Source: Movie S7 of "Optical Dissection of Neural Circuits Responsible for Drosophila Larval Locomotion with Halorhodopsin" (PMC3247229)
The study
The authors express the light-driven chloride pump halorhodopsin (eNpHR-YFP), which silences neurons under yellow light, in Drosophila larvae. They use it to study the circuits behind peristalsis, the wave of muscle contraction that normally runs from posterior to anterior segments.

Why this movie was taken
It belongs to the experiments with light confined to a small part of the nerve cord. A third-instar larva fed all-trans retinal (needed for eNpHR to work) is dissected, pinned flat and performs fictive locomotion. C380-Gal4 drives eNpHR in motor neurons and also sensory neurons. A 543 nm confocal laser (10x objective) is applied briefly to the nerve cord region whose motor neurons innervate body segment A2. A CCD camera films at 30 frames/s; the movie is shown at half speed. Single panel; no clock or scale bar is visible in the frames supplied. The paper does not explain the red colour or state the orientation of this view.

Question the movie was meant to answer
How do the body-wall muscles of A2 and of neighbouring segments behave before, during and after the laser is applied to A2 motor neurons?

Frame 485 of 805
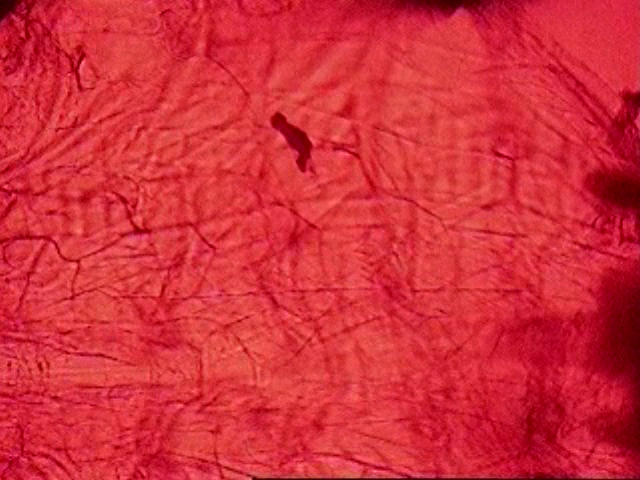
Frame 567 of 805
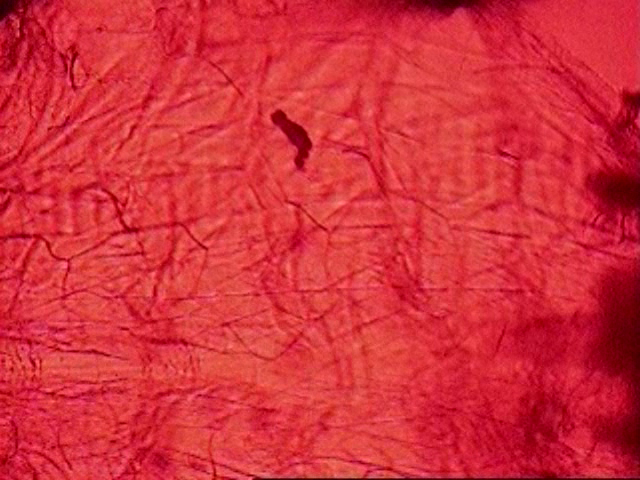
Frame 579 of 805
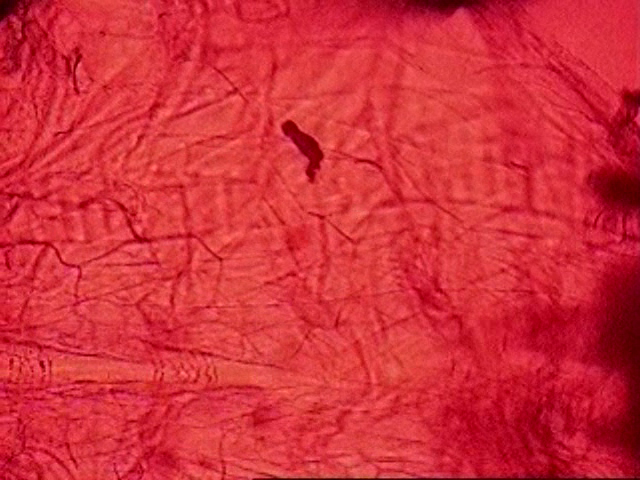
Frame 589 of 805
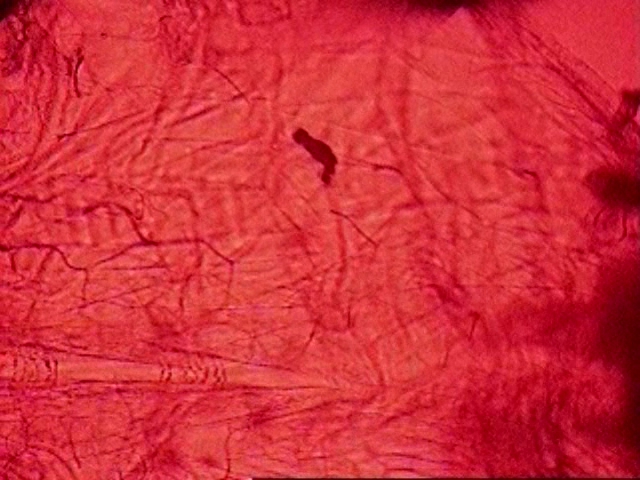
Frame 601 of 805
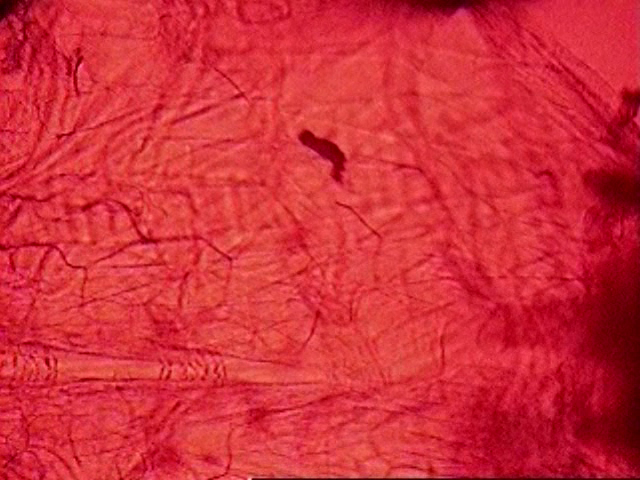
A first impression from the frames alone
The wave seems to keep its place although the stalled segment has almost fully relaxed. Seen: the mid-wall relaxes to roughly 80% and then 90% of its starting length. The wall is nearly quiet by about frames 542-567. Strong shortening then starts just ahead of the stall point, while the rear is only stretched. Inference: the wave position was held for about a second with little visible muscle contraction, so a persistent central state may store it rather than ongoing shortening or its proprioceptive signal. This goes beyond saying that A2 is blocked and recovers. Residual tension, subthreshold motor firing or a local new start could also explain it.

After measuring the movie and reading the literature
Paused crawling wave resumes after stalled segment mostly relaxes
In the one stalled wave of this movie, silencing the nerve cells for the next segment stops a fly larva's crawling wave, the last contracted segment relaxes to about nine tenths of its length, and the wave then carries on from the same place; the original paper already reports this and suggests a memory in the nerve cord.

What cannot be shown comes first: no neurons, tension or sensory firing were recorded, so what stores the wave position is inference. The movie holds one stalled wave in one larva.

In that wave (1 of 1) the described sequence is real. A4 and then A3 shorten to about 0.6-0.65 of rest while A2 stays near full length. A3 then lengthens to 0.92 and the wall is nearly still at about frames 540-556. A2 starts to shorten at 559-571 and A1 follows; A5 and A3 only stretch. Template matching gives the same A3 length in the hold, 0.93.

Several measurements limit the claim. A3 keeps 8-9% shortening until A2 pulls it out, so tension or low-rate motor firing could mark the place. The still period is short, around 0.3 s. The laser was four pulses with dark gaps of about 0.2 s, not one block. A2 does not contract in those gaps, which fits its delay of 0.4-0.6 s after final release.

Controls mostly favour a held position. At rest, 0 of 2 laser trains in S8 moved any segment by more than 3%. In S6, 3 of 3 pauses with a visible front resumed near the stop, judged by eye because automatic detection failed. S9 is mixed: with light behind it, the front hesitated for about 13 frames but the next segment contracted before the light ended.

None of the main finding is new. Fig. 7D is this experiment: A3 ends at 6.13 s, light off at 6.70 s, A2 starts at 7.20 s. Fig. 6 adds restart with all segments relaxed, and restart rate against block duration, one of the tests the first reader proposed. The Discussion proposes a memory of phase, perhaps interneurons that keep firing. PMC4829418 is the nearest later result: inhibitory interneurons stop the front and the wave sometimes resumes there, 4 of 25 trials.

One detail is in the pixels but not in the figure or the passages read. A3 shortens twice during the stall: it lengthens by 14% around the first dark gap, shortens by 10%, then relaxes. It might be the front re-firing when its neighbour is briefly freed. But only 1 of 3 gaps is followed by it, and the lengthening starts before the gap, so a chance double burst fits as well.

Verdict: observation confirmed with the correction that A3 is not fully slack; the central-state inference is plausible and is the authors' own; low interest.

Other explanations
1. Rebound of released A2 motor neurons alone, about 5%. For: A2 starts 0.4-0.6 s after light-off. Against: 0 of 2 trains in S8 gave a contraction.
2. Residual A3 tension or its stretch signal holds the place, about 15-20% as a contributor. For: 8-9% shortening remains. Against: the paper notes waves continue, slowed, without sensory feedback, and restart follows a global block with all segments relaxed.
3. Subthreshold or low-rate motor firing in the hold, about 25% as a contributor; not excluded by muscle movies and overlaps the main account.
4. Chance new start at A2, below 5%. Against: the published restart rates and 3 of 3 in S6.
5. Tracking, drift or splice artefact, below 3%.
Percentages for 2 and 3 are contributions and can overlap with the main account.

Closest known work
Nearest: PMC3247229 (source, opened): same event, same memory interpretation; nothing of the main claim is left as new.
PMC4829418 (opened in passages): local activation of inhibitory GDL neurons at the front relaxes those segments and stops the wave (18/25); on light-off it sometimes resumes there (4/25). Same stop and resume; differs in driving an interneuron.
PMC5907184 (opened in passages): review that lists the source paper and Matsunaga 2017 (gap-junction signalling from motor neurons); the latter did not come up in search and was not read.
PMC3616270 and PMC6572865: searched for pause/resume terms only, no match.
Left over: the second A3 shortening, for which no report was seen in the passages read.

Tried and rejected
The first length map had an indexing error (left panels) and was redone. A missing piece of movie was suspected: Fig. 7D gives a laser period of 2.53 s, the movie about 2.2 s at 60 file frames per s, and the last pulse is short. No jump was found and both S8 trains also end in a short pulse; the clock mismatch is unexplained. Automatic front detection in S6 failed: its peaks sat at body edges and brightness changes, so the 3 of 3 is by eye, and the cut at about frame 304 was excluded. My earlier statement that the S9 wave passes light without any stall was too strong: the front region held at about 0.89-0.91 from 237 to about 250 during the 226-260 light, then the segment ahead contracted before the light ended. It advanced under light but hesitated; there is no unlit wave in S9 measured for comparison.

